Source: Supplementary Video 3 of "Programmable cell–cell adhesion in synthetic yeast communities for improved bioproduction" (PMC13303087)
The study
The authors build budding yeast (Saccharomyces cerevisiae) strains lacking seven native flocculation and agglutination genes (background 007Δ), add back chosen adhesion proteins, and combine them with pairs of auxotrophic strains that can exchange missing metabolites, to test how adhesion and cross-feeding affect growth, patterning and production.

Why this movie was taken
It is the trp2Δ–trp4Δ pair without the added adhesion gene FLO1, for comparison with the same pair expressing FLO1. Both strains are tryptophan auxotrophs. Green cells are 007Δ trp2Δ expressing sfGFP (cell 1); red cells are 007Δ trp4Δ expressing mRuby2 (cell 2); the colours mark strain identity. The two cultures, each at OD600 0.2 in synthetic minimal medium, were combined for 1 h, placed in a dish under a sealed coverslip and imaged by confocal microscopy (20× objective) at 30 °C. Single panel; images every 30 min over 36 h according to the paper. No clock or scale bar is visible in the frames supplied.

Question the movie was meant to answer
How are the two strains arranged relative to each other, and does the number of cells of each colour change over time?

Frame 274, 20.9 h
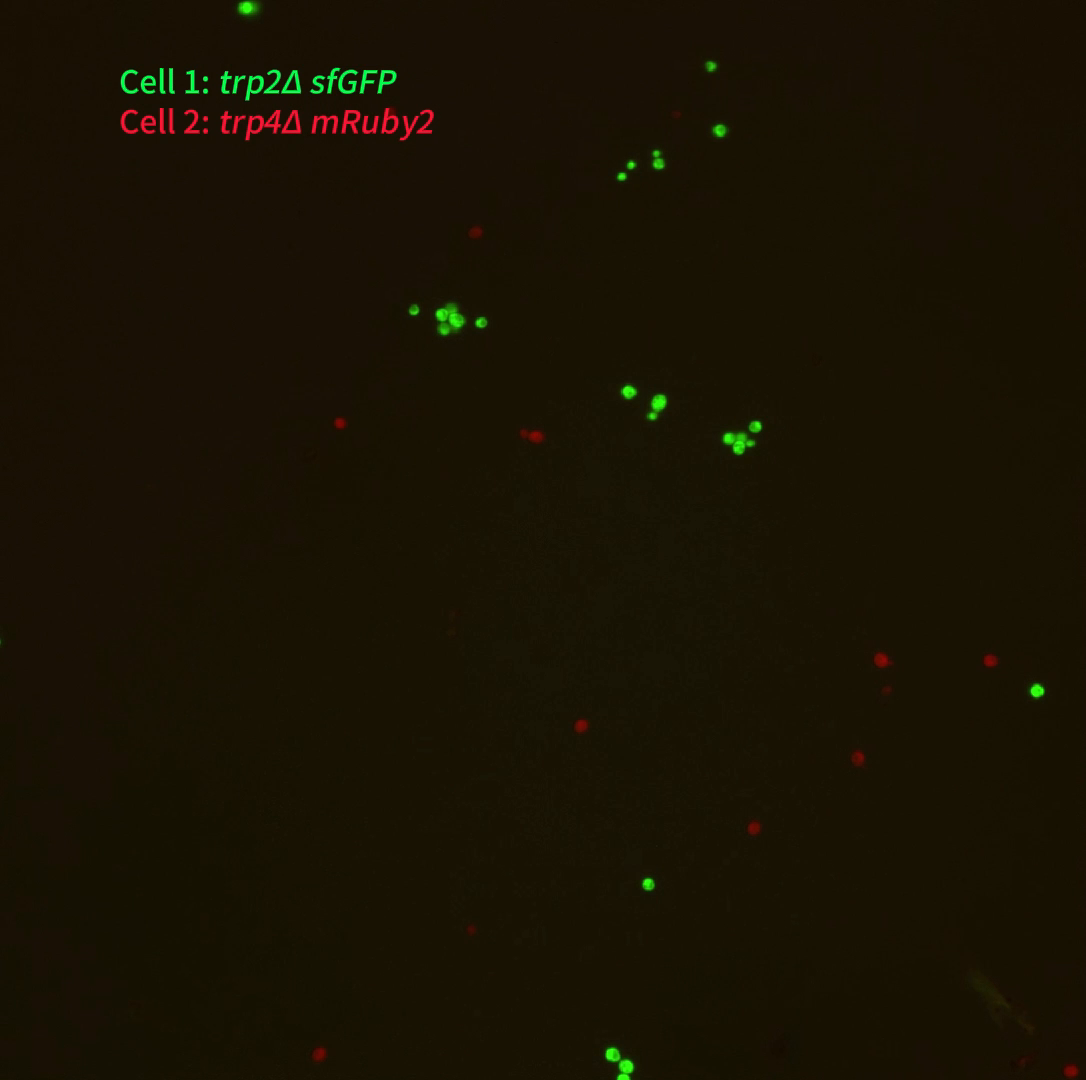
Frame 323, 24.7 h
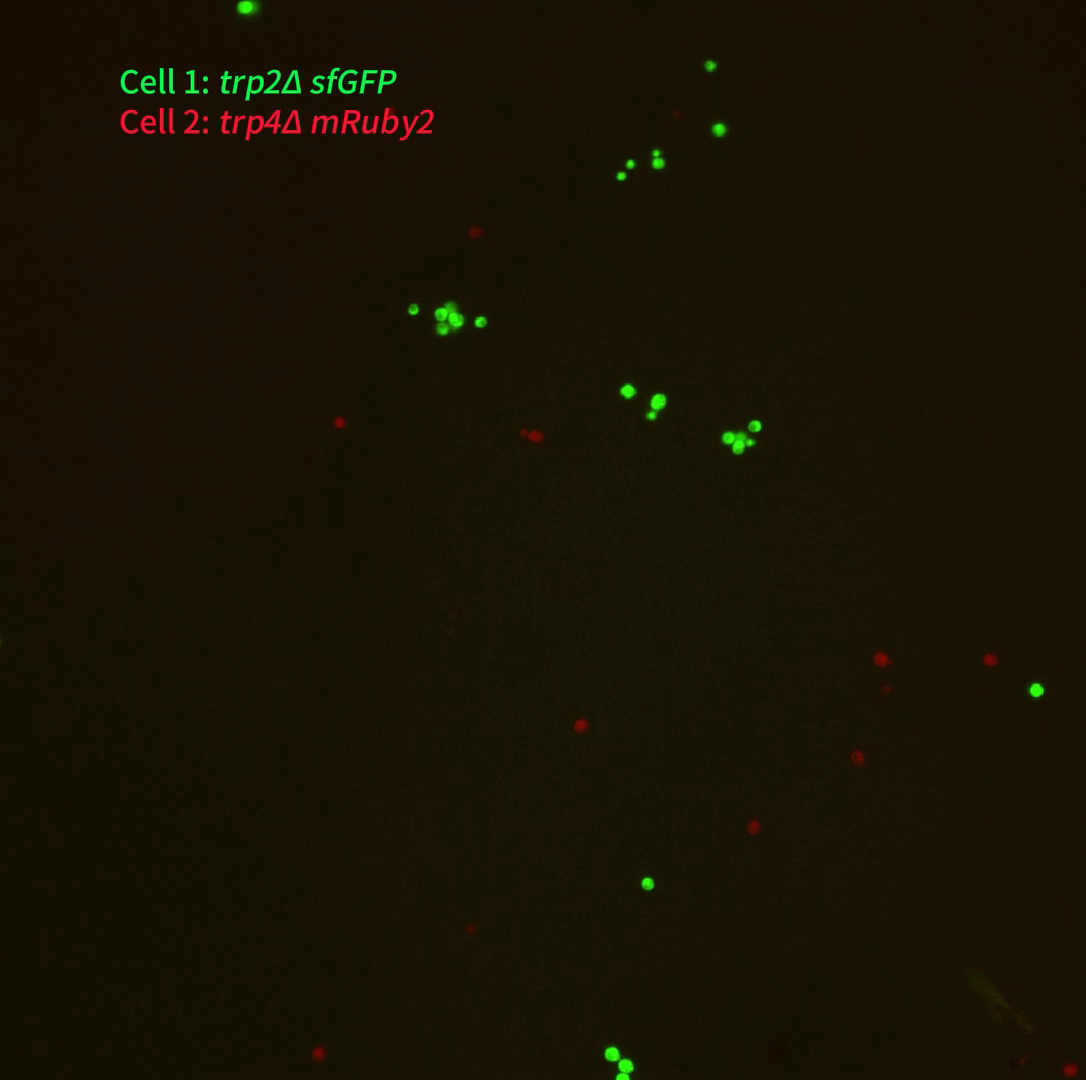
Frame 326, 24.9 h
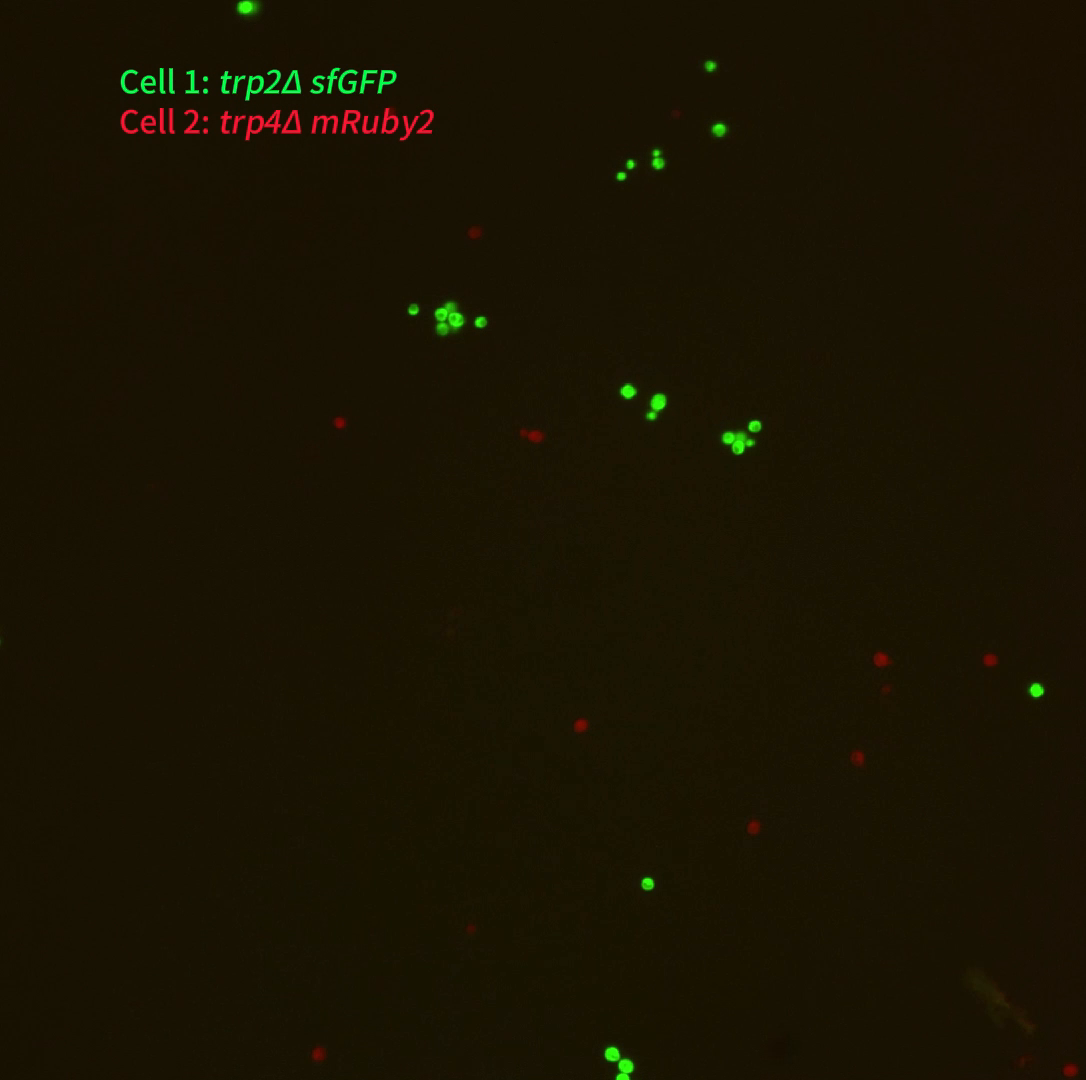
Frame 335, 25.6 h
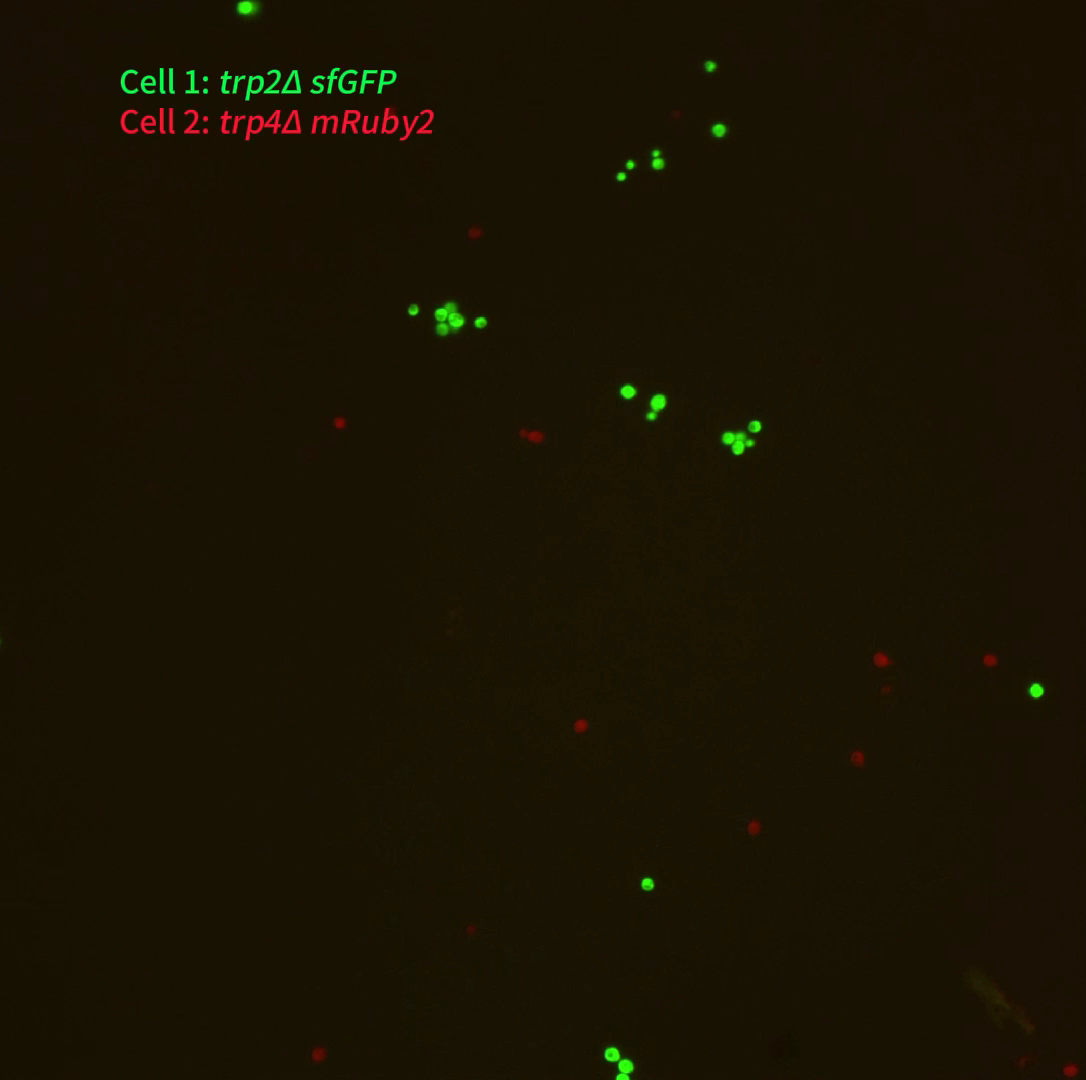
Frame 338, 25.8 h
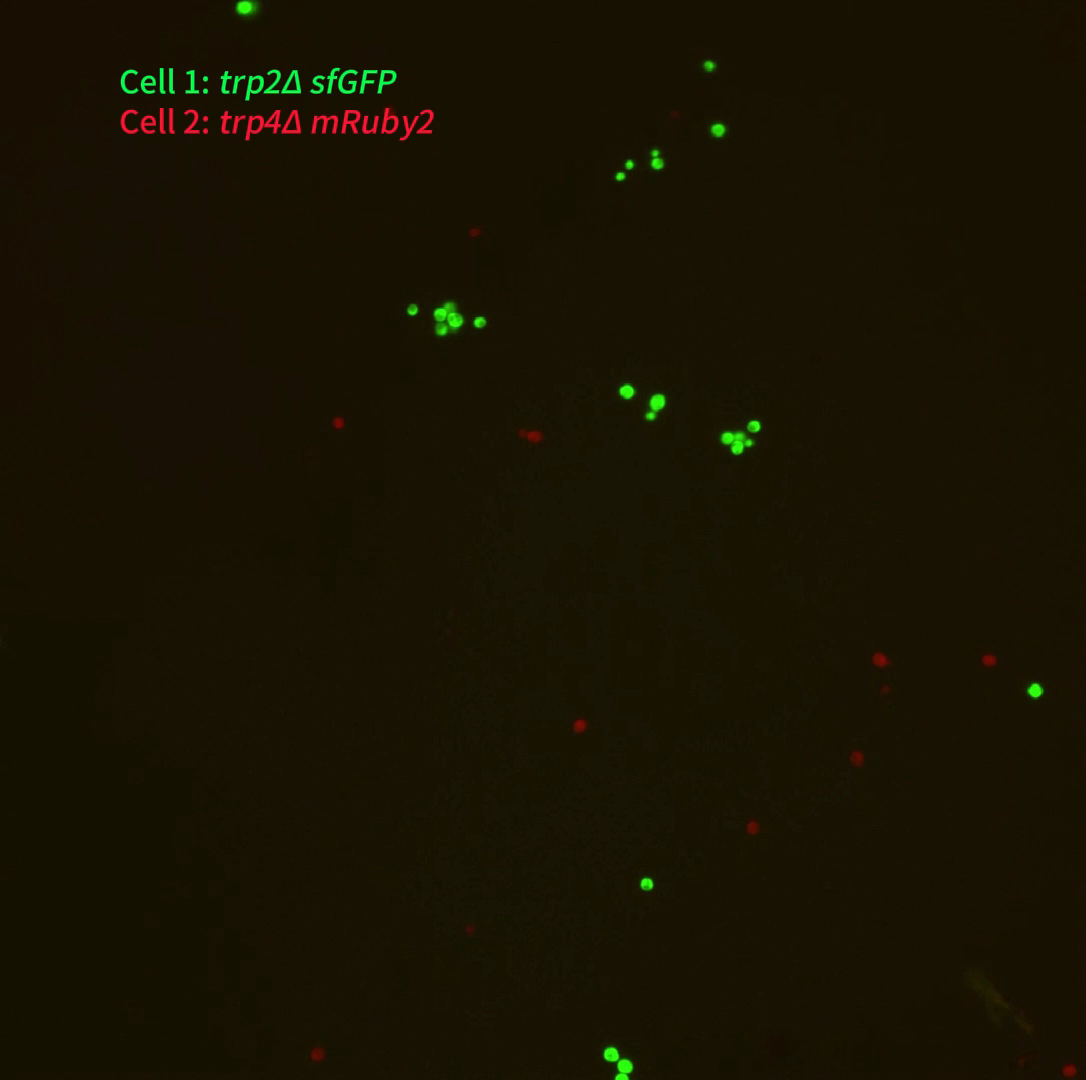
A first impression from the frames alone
Trp2Δ cells keep accumulating sfGFP and enlarging for many hours after division almost stops. Frames: no daughter separates after about the 17.2 h label. One cell rebuds near 31 h, but the other trp2Δ bodies still enlarge and brighten, and the largest cell keeps one bud for about 27 h. Established: new sfGFP needs tryptophan, and cell-cycle arrest under limitation for a natural nutrient usually falls in unbudded G1. Inference: a trickle of anthranilate or recycled amino acids may support synthesis but not bud completion, so cells stall in budded as well as unbudded states. Accumulated light damage, vacuole swelling, and saturation or glow are live alternatives.

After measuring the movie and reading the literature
Starved yeast keep growing after division nearly stops
In one field of tryptophan-requiring yeast, division nearly stopped after about 17 hours, yet all 10 green cells that could be measured gained green signal over the next 18 hours and 8 of 10 also measured larger; why they do so, and where in the cell cycle they sit, was not tested.

What could not be tested comes first: the material has no trp2Δ-alone movie, cell-cycle marker, dark control or unsaturated stack. Cause and cell-cycle stage remain inference.

Budding yeast usually couple growth to division: a cell enlarges, commits at Start and buds. In this field the coupling loosens. The closing frames replay the opening and were dropped. Green peaks go from 31 to 44 by about 17 h, then stay at 44-46, while green area rises by a third. One mother rebuds, at about 31 h.

Of 10 green cells that could be measured singly, 10 gained total signal over the last 18 h. Size is harder, because many saturate. With a free edge width, 8 of 10 were larger; two were not. In heavily saturated cells the outline alone could equally come from a cell of constant size made 2-3 times brighter. Two satellite daughters escape this objection: with little saturation, a steady edge and level or higher brightness, they grew about 1.7- and 1.5-fold in volume if spherical. Among red trp4Δ partners, 1 of 8 brightened and none grew by more than 0.35 px. So protein accumulation without division is seen; enlargement is secure in two cells and probable in most.

The largest cell holds a small bud for about 25 h. That does not make it an arrested bud. In both cases where the mother's later behaviour decides, she rebudded with the earlier daughter still attached. The other attached bodies are undecided.

Two trp2Δ clusters at the edge of the FLO1 movie behave similarly, but only as groups and amid drifting cells. met14Δ cells and prototrophs keep dividing, which argues against a general light block, though dose matching is unknown. lys2Δ cells swell while dimming, so swelling alone is not evidence of synthesis.

The best explanation is a trickle of anthranilate, tryptophan or recycled amino acids that supports synthesis while Start becomes rare. Anthranilate feeding is published, and auxotrophic monocultures barely grow. Two unbudded cells end above three of four earlier budding sizes but below the fourth, so a normal slow G1 stays a serious rival.

The paper prints this field in Fig. 3c and reports only lower density and slower growth. Bulk Trp2-Trp4 plots show no single cells. Purine-starved ade8Δ yeast are already known to enlarge after division stops. This is a new case of a known kind.

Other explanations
1. Saturation or glow as the cause of apparent ENLARGEMENT: about 10% overall, but it cannot be excluded for most single saturated cells. Against: A_left and A_right grow with steady edge and little saturation. As the cause of the signal rise: under 5%, since clipping lowers it. A green-only gain change is not excluded; flat background argues against it.
2. Vacuole swelling without synthesis as the whole cause: about 7%. For: lys2Δ cells swell while dimming, 2 of 2. Against: total trp2Δ signal rises in 10 of 10 and amplitude does not dilute in A_left or A_right. It may contribute.
3. Light damage blocking division: about 10%. Untested: no dark control or dose record. Against: met14Δ and prototroph cells divide throughout.
4. Normal long G1 of small daughters alone: about 13%. For: satellites are very small; E and F begin near 4 px; 1 of 4 earlier budding sizes was larger than E or the freed daughter ever became. Against: they exceed the other 3 of 4.
5. True budded-state arrest in some cells: about 10%, compatible with the main explanation. For: the largest cell's bud stays about 25 h and grows little. Against: 2 of 2 decidable attached bodies were not unfinished buds. Needs septin or nuclear marker.

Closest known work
Nearest opened: PMC8780165. ade8Δ yeast starved of purine stop increasing in number after about 2 h while OD rises; cells enlarge, budding index falls (about 30 to 15%), DNA mostly 1N. Same: auxotroph enlargement after division stops. Differs: purine, 4 h batch. Left as new here: an 18 h single-cell record in a tryptophan cross-feeding pair with rising sfGFP.
PMC10374442 (opened): trp2Δ-trp4Δ syntrophy by anthranilate, trp2Δ predominance; no single-cell size in passages read.
Abstracts only: PMC7470746, lysine auxotrophs show overactive growth under limitation; PMC6386581, growth without division dilutes cytoplasm, not seen here; PMC3658268, daughters arrest in G1 in low metal while mothers divide; PMC3561091, nitrogen starvation delays G2/M and autophagy supplies amino acids.

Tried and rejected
Empty montage from wrong crop. Half-maximum area rejected as a size measure. Threshold contour rejected as proof of enlargement in saturated cells, by simulated null. Free-edge fits late in E, B2 and B_mid trade radius against edge width. Fits for Video 4 clusters, group D's small body and the large lys2Δ group hit bounds or jumped. D_sat includes neighbour light; the early fit of 'top' is noisy (s.d. 1.47 px) because it was still moving. Frames 461-471 rejected as a splice. Earlier statement that satellites grew 1.5-1.8-fold narrowed to 1.5-1.7-fold.

